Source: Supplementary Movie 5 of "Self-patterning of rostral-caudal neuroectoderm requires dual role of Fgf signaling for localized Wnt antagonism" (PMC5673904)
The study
The authors grow mouse embryonic stem cells as floating 3-D aggregates (SFEBq culture, 3000 cells per aggregate, chemically defined medium without added growth factors), in which the cells become neuroectoderm. They use fluorescent reporters to study rostral-caudal patterning in this tissue and test what Fgf and Wnt signalling do in it.

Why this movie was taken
It is part of the description of Wnt signalling in aggregates developing without added Wnt agonist or inhibitor. The line is Rax::GFP//7TCF::Cherry. Green is Rax::GFP, a marker of rostral forebrain identity; red is 7TCF::Cherry, a reporter of canonical Wnt (TCF) activity. Left panel: DIC merged with green and red; right panel: green and red only. One aggregate, confocal time-lapse, culture days 1.25 to 6.25, one frame per 40 min, played at 15 fps. The printed clock (hours:minutes) runs from 00:00 to 114:40 and starts at the beginning of filming, not of culture. No scale is given for the movie.

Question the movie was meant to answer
When and where in the aggregate do the Rax and Wnt reporter signals appear, and how do they relate to each other in space and time?

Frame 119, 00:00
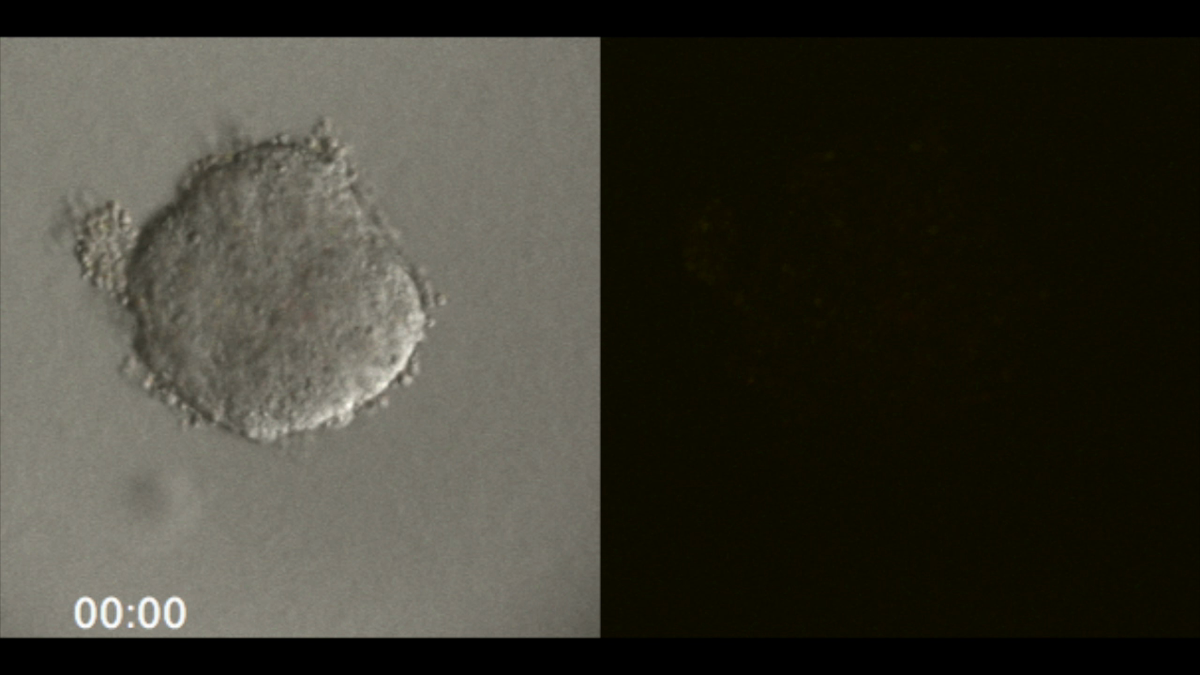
About 3000 mouse embryonic stem cells have joined into a single floating aggregate, roughly 30 hours into culture. Cadherin-based adhesion probably holds them together: most cells are packed so tightly that individual outlines are hard to see. Rounded cells cling loosely to the surface and form a small clump on one side; these are probably unincorporated or dying cells.

In this kind of culture, cells are known to leave pluripotency, pass through an epiblast-like state and become neuroepithelium over several days. With no added growth factors they tend toward rostral forebrain, where the transcription factor Rax is expressed. In the embryo, Wnt opposes that fate: Wnt ligands stabilise β-catenin, which acts with TCF on target genes and promotes caudal identity. Here 7TCF::Cherry reports that transcriptional activity and Rax::GFP reports rostral identity, each with a delay while protein accumulates and matures. Since no Wnt agonist or inhibitor is added, any patterned Wnt response would have to arise from the aggregate's own signals.

For now neither programme is detectably on. Only scattered faint specks appear, some over the loose clump, which fits autofluorescence of dying cells better than reporter expression. The mass shows no obvious epithelial layer or axis, although molecular differences between cells could already exist.

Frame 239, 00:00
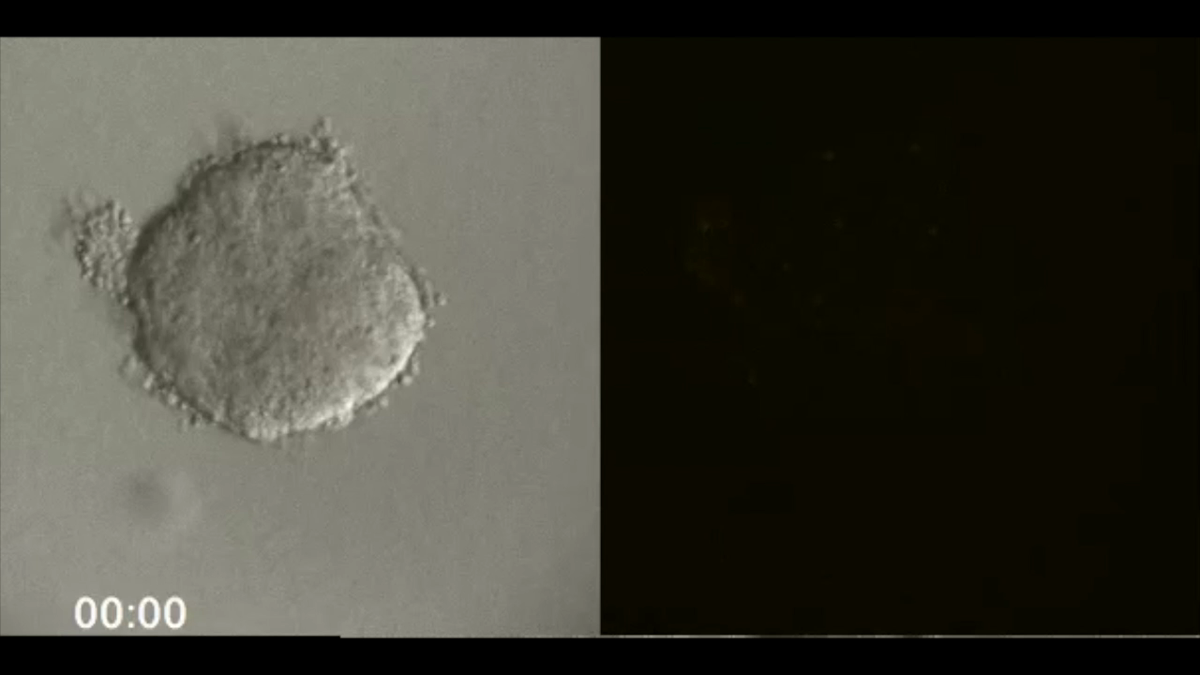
The aggregate has not changed, because no developmental time has passed: the clock still reads 00:00 and this is the same starting moment held on screen. Every cell along the edge, and the loose clump attached to it, sits exactly where it was. The slightly crisper specks reflect video compression, so they are not the first Rax::GFP or 7TCF::Cherry expression.

The starting point therefore stands: about 30 hours into culture, neither Rax expression nor TCF-driven transcription has produced detectable reporter in the compact mass. That does not show that Wnt signalling is absent, since a weak or very recent response could still lie below detection while Cherry accumulates and matures.

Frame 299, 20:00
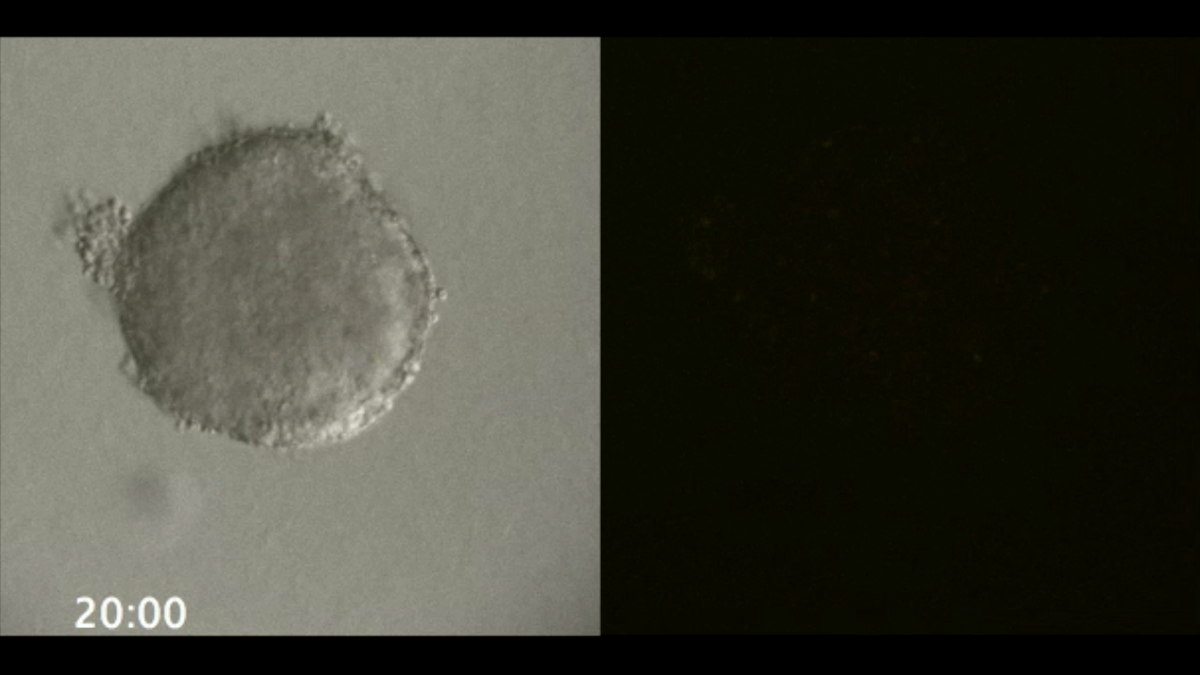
The aggregate is first rounding up, then growing, while both reporters stay off. Over the first 7 hours or so its angular outline smooths toward a sphere with little gain in size. Cell adhesion and cortical tension probably drive this, by minimising exposed surface as cells rearrange. It then slowly enlarges, ending roughly 6% wider, or perhaps a fifth larger in volume if it stays nearly spherical. Proliferation is the likely source. Mouse ES cells typically divide in well under a day, so this small gain suggests that tighter packing or cell loss offsets division, although growth in depth is not visible here. The surface grain becomes less distinct, consistent with compaction, but focus could contribute.

The loose clump stays outside, supporting the idea that its cells are not integrating. By about day 2.1, neither Rax::GFP nor 7TCF::Cherry shows a sustained or localised rise above the faint specks. Cells may be leaving pluripotency, but neither reporter measures that, and no epithelial layer is evident.

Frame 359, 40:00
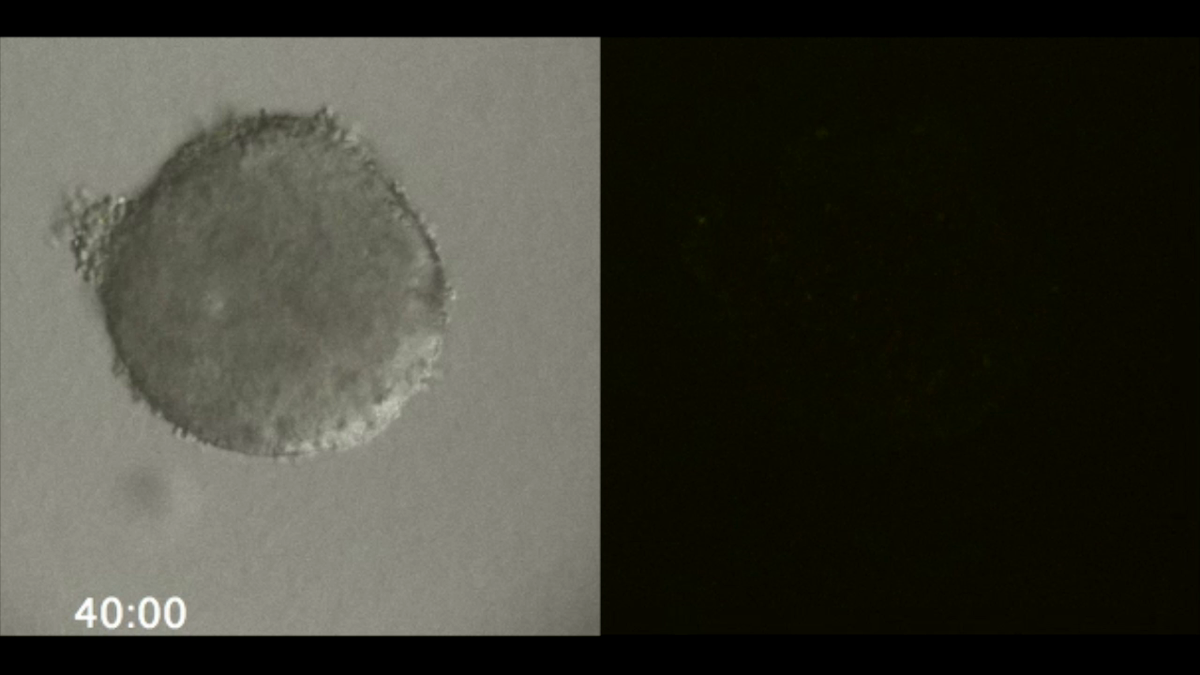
The aggregate keeps growing as one cohesive mass while both reporters stay silent. It widens steadily by about 7%, perhaps a fifth to a quarter in volume if it enlarges similarly in depth. Proliferation is the likeliest source, but with cells able to divide more than once in 20 hours, this is still less than unrestrained division would give, so cell loss or tighter packing probably continues. The interior transmits less light, as expected from thicker tissue, though illumination or focus may contribute. The loose clump hardly moves while the compact surface advances into the space it occupied, so its projecting part becomes clearly shorter. The growing tissue may be overrunning or flattening these cells, though nothing shows that they join it.

By about day 2.9, cells in comparable cultures are passing through an epiblast-like state toward neuroectoderm, so the silence of Rax::GFP fits a stage before regional forebrain identity. 7TCF::Cherry shows no patterned Wnt response either: the faint specks form no growing domain. I see no clear epithelial layer, and a small pale interior spot is too isolated to call a lumen.

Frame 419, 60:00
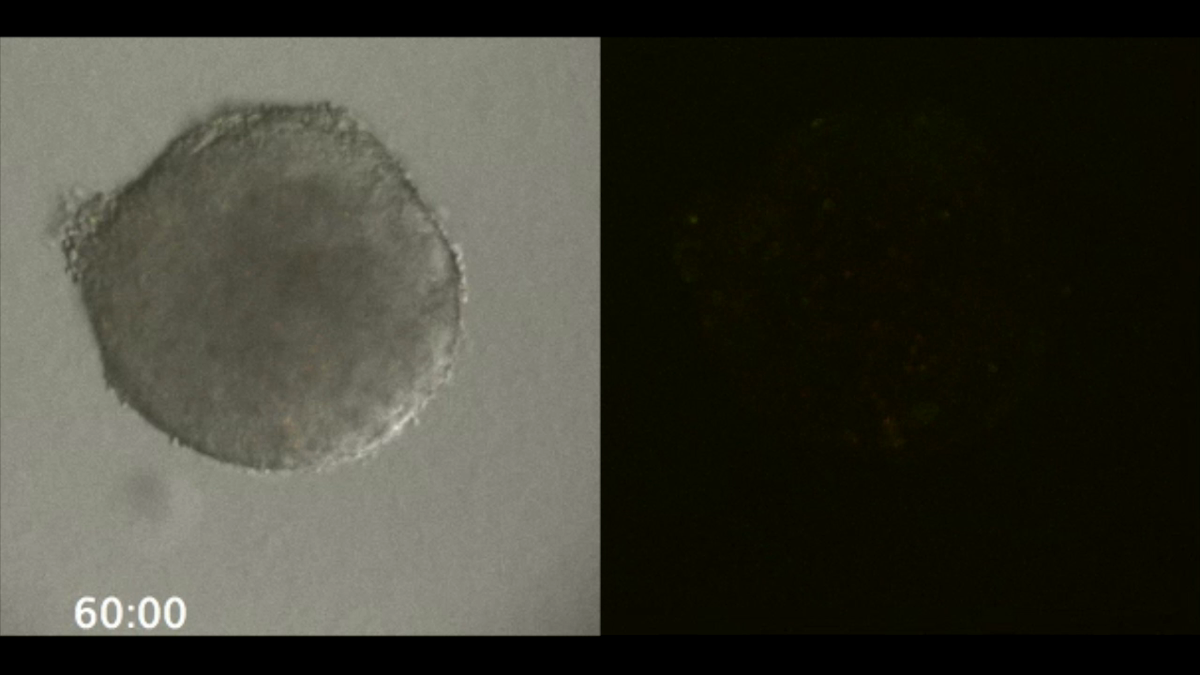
The aggregate keeps growing, and neither reporter yet shows a convincing response. From about clock 44 h a few small spots recur near the margin roughly a quarter-turn from the loose clump, and they persist to 60 h. They carry signal in both the 7TCF::Cherry and Rax::GFP channels and grow little, so autofluorescent dying cells are likelier than local TCF activity. Other faint Cherry-channel patches, including one beside the clump, change shape from frame to frame with square edges, so they reflect video compression. Rax::GFP has no recognisable domain by day 3.75; a trace of haze along the margin next to the clump side is at the limit of detection.

This silence does not exclude TCF activity that is weak, recent or deep in the tissue, because Cherry takes hours to accumulate and mature.

The aggregate widens by another 8% or so, probably through continued proliferation, and its surface advances over more of the nearly stationary clump, leaving a low cap of rounded cells. Its centre darkens relative to a paler periphery, as thicker tissue would, although dense or dying cells in the core, or early organisation of an outer epithelium, could add to this. No distinct epithelial layer is resolved, and the pale interior spot has disappeared, giving no support for a lumen.

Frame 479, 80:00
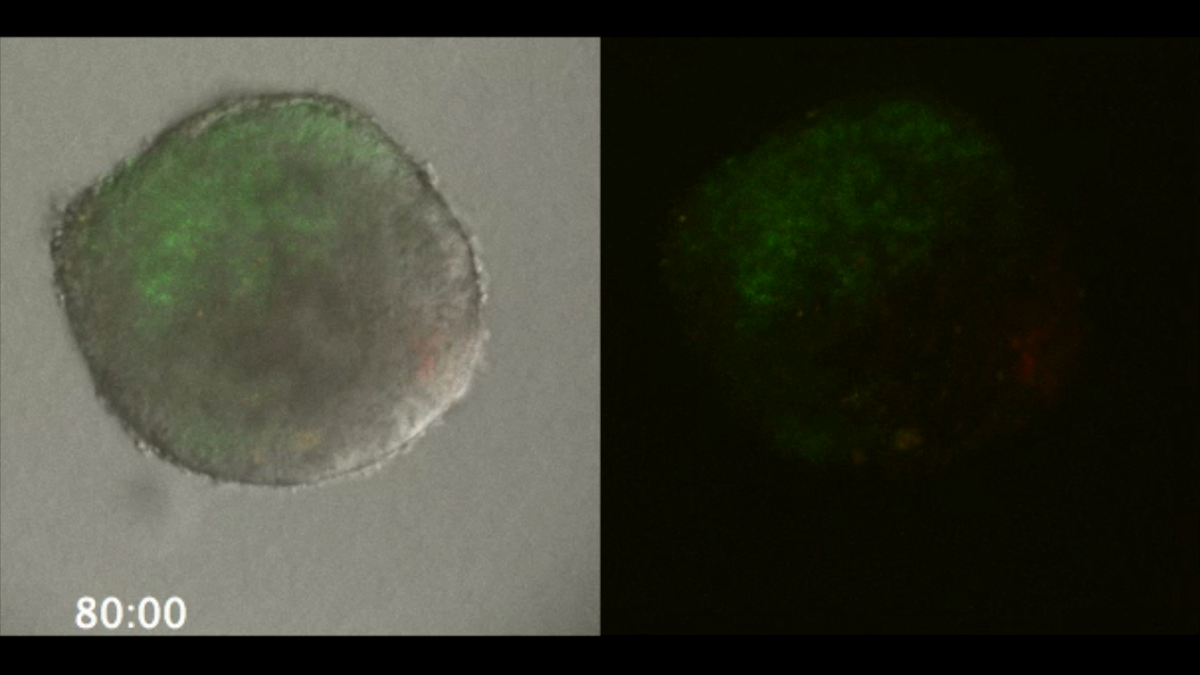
The aggregate has broken symmetry: Rax::GFP and 7TCF::Cherry now occupy nearly opposite sides. Rax::GFP appears first, at about 64–67 h (day 4), as separate faint patches on the clump side and along the adjoining margin. These brighten and merge into a domain covering roughly a third of the visible tissue, with a weak separate patch elsewhere from about 76 h. Such spread within 13 h probably reflects many cells switching on Rax, more than expansion of a few founders.

Across from this domain, a very faint, diffuse 7TCF::Cherry rise recurs from about 72 h, near the detection limit. It becomes clear by 76–77 h and forms a distinct small cluster by 80 h, with weakly labelled tissue between. Rax therefore becomes visible roughly 5–10 h before the Wnt response, depending on where detection is set. The opposed positions fit Wnt opposing rostral identity, but do not show which programme started first, since both reporters lag. The spots carrying both signals near another margin lie outside the Cherry cluster and remain isolated, as expected of autofluorescent dying cells.

The aggregate widens about 9%, and its paler, faintly radial periphery suggests epithelial organisation. The loose clump has flattened into a thin layer of rounded cells on the surface of the Rax side. Whether any of its cells joined the tissue cannot be told.

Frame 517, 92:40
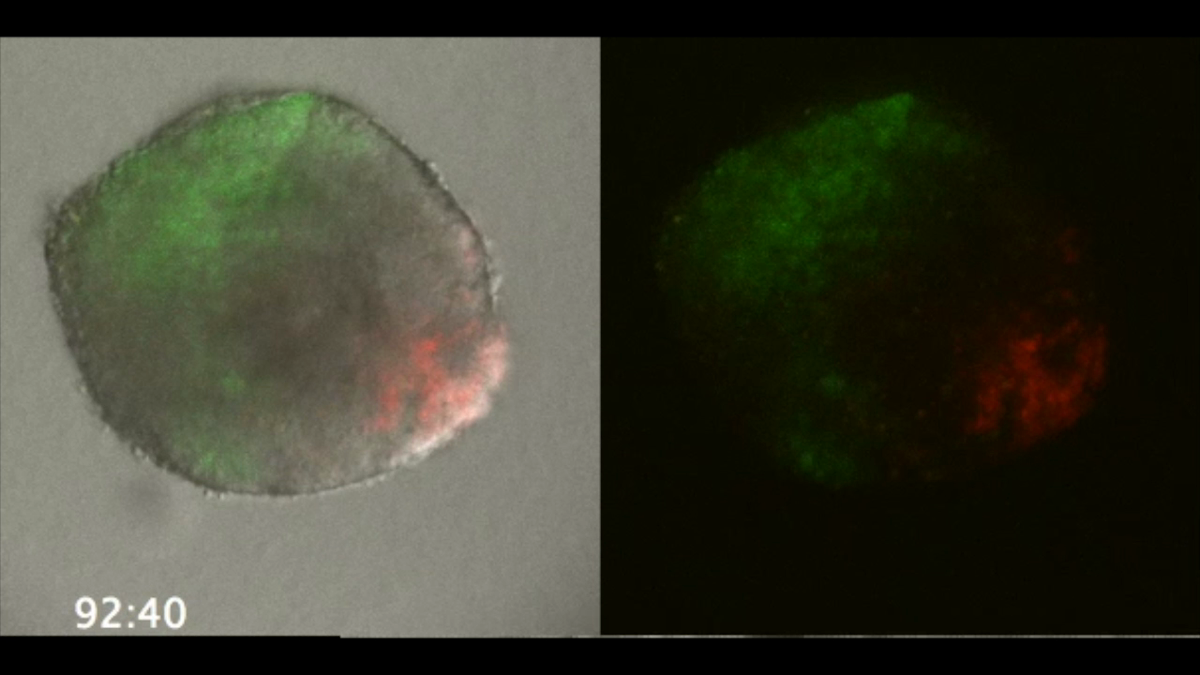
The aggregate is strengthening its two-sided pattern, with the Wnt response now changing faster than Rax. The 7TCF::Cherry cluster brightens and spreads several-fold in area, inward and along the margin, and small separate spots appear farther along the edge from about 88 h. One or so division cycles could hardly produce this, so more cells are probably crossing the detection threshold, through recruitment or continued Cherry accumulation. Unlabelled gaps among bright cells suggest uneven Wnt responses or reporter expression. In the same study, an aggregate bathed in a Wnt agonist also becomes mottled, so a gap need not mean a local lack of ligand.

Rax::GFP brightens more modestly, with total signal rising by roughly half or a little more, and concentrates toward its margin with a sharper edge facing the Wnt side. Its smaller separate patch also brightens, about twofold, so rostral identity is not yet confined to one place. The domains do not visibly overlap, and weakly labelled tissue still separates them. This supports mutually exclusive states, though not direct repression.

The Wnt-active margin bulges from about 84 h, accounting for much of a 7% lengthening along the Rax–Wnt axis. Local growth or cell rearrangement could drive it. The dual-signal spots fade, further favouring dying cells.

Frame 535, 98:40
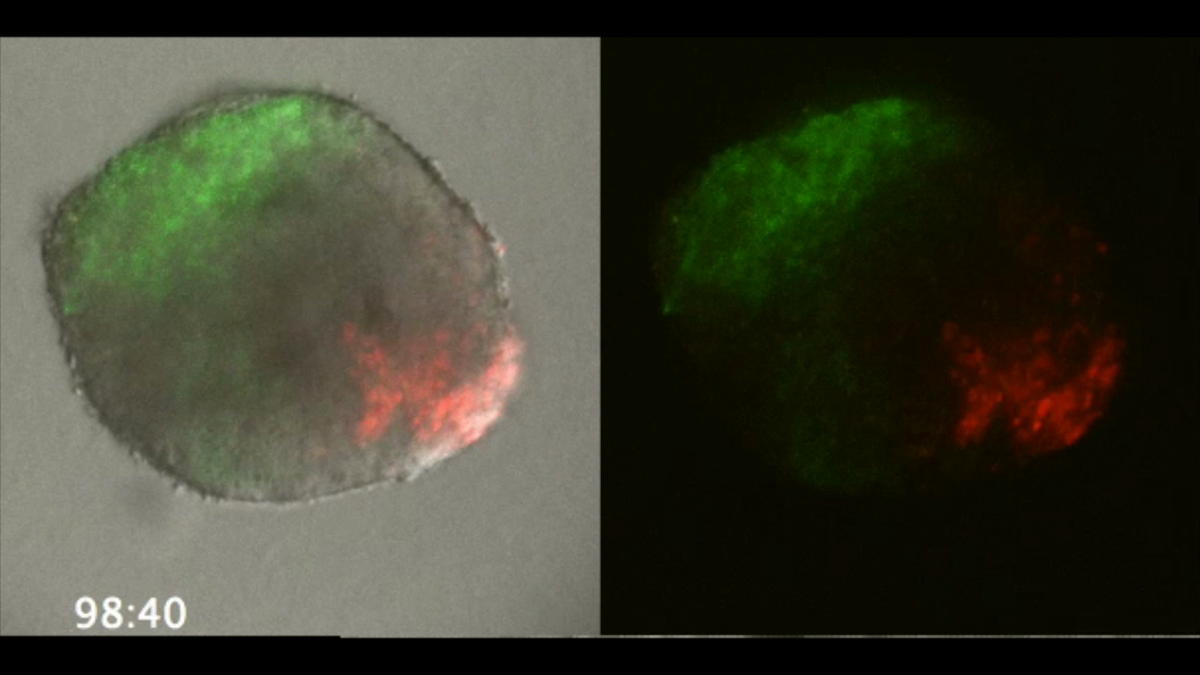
The aggregate is pulling its two identities further apart: the Wnt response intensifies and reaches inward, while Rax expression concentrates at the opposite margin. 7TCF::Cherry brightens steadily, and from about 95 h a labelled limb extends from the cluster toward the core. Cells may be moving inward or newly crossing the detection threshold, since individual cells cannot be followed. An unlabelled notch persists between bright strands, so neighbouring cells still differ in TCF activity or reporter expression. Sparse weak cells remain along the adjoining margin.

Rax::GFP strengthens in a band along its margin but fades on its inner side, and the smaller patch dims to a diffuse haze. GFP is usually stable for many hours, so Rax shutdown alone would hardly clear it in 6 h; cell rearrangement, dilution by division or a shift in depth probably contributes. The broad unlabelled zone between the domains makes contact-dependent repression at a shared border unlikely as the sole explanation.

The Wnt-side bulge advances, contributing most of a roughly 4% widening.

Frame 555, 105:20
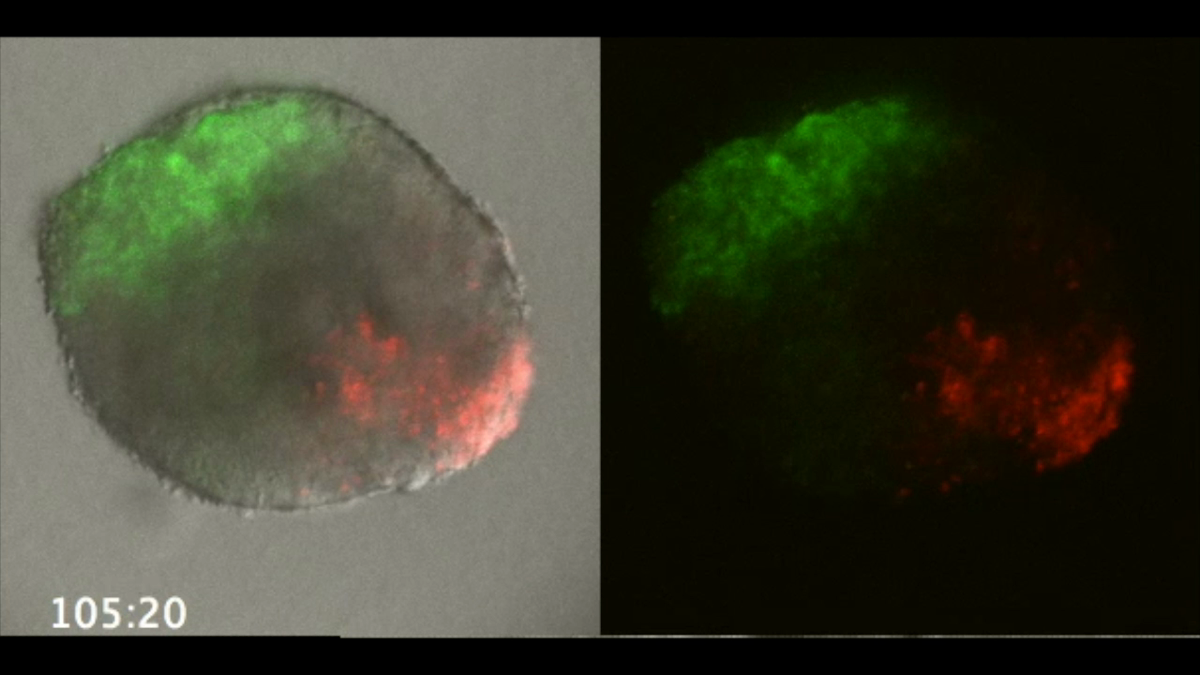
The Wnt-responsive population is splitting into a dense marginal band and a looser interior group, while the Rax domain becomes more compact. The inner 7TCF::Cherry limb changes shape between neighbouring frames, fills most of the notch by about 101 h, then breaks into small clusters and single spots. Cherry synthesis and decay are too slow to redraw a pattern in an hour or two, so the labelled cells are probably moving or being rearranged, although shifts in depth could contribute. This favours cell rearrangement over recruitment for the interior pattern. A few weak spots also appear toward the adjoining margin, whereas the marginal band stays bright and cohesive.

Rax::GFP brightens and resolves into curved bright strands with an uneven outer contour, which might reflect epithelial folding. Its smaller patch is now almost gone, leaving one main Rax domain in view. No Cherry-positive cells visibly enter that domain. The aggregate widens by only 2–3%, mostly at the Wnt side.

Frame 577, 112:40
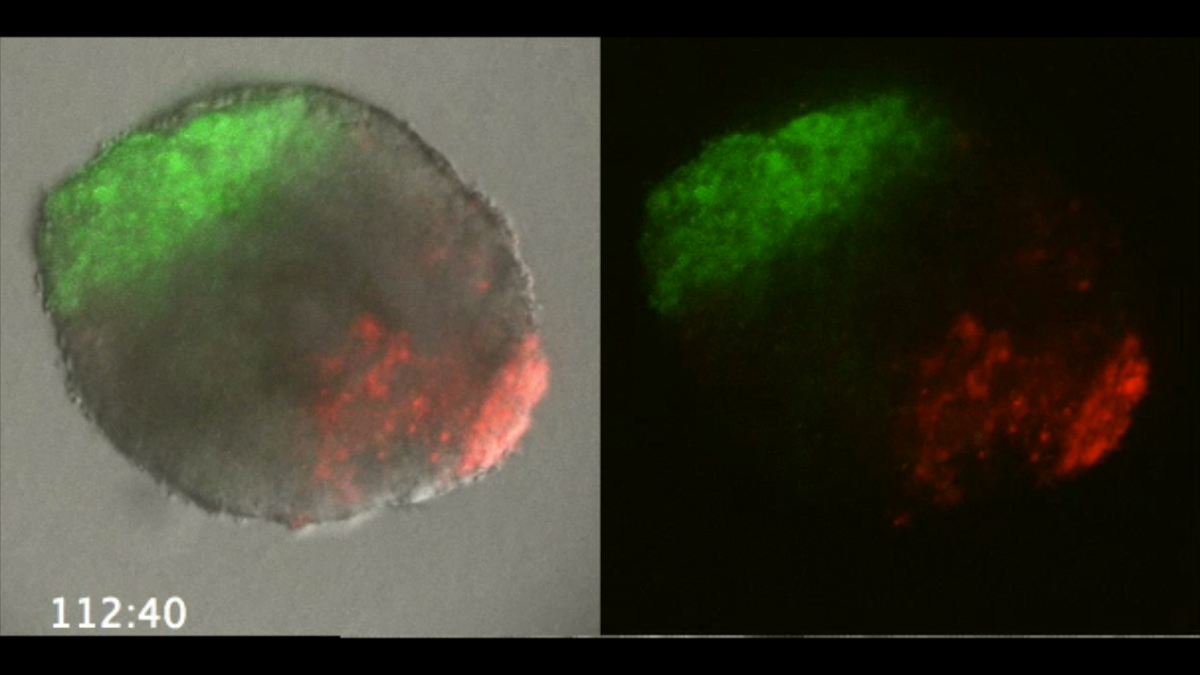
The Wnt-responsive cells are segregating into two populations: a compact group at the bulging margin and a looser network inside. The marginal 7TCF::Cherry band gains an increasingly clean, nearly straight inner edge as weaker tissue opens behind it. The inner group breaks up and re-forms between frames while spreading toward the adjoining margin. Continued reshaping within hours supports cell rearrangement, although depth shifts remain possible. Differences in adhesion could sort the two groups; the inner cells may be more motile, even mesenchymal, but neither reporter identifies their fate. A lone Cherry spot at a small surface protrusion from about 107 h could be a shed or dying cell.

Rax::GFP cells form a more even domain with a sharper, straighter inner boundary, and the curved strands soften, weakening my folding suggestion. Weak Cherry spots increase slightly along the margin between the domains, yet unlabelled tissue still separates the main populations. The aggregate widens about 4–5%, largely through the Wnt-side bulge.

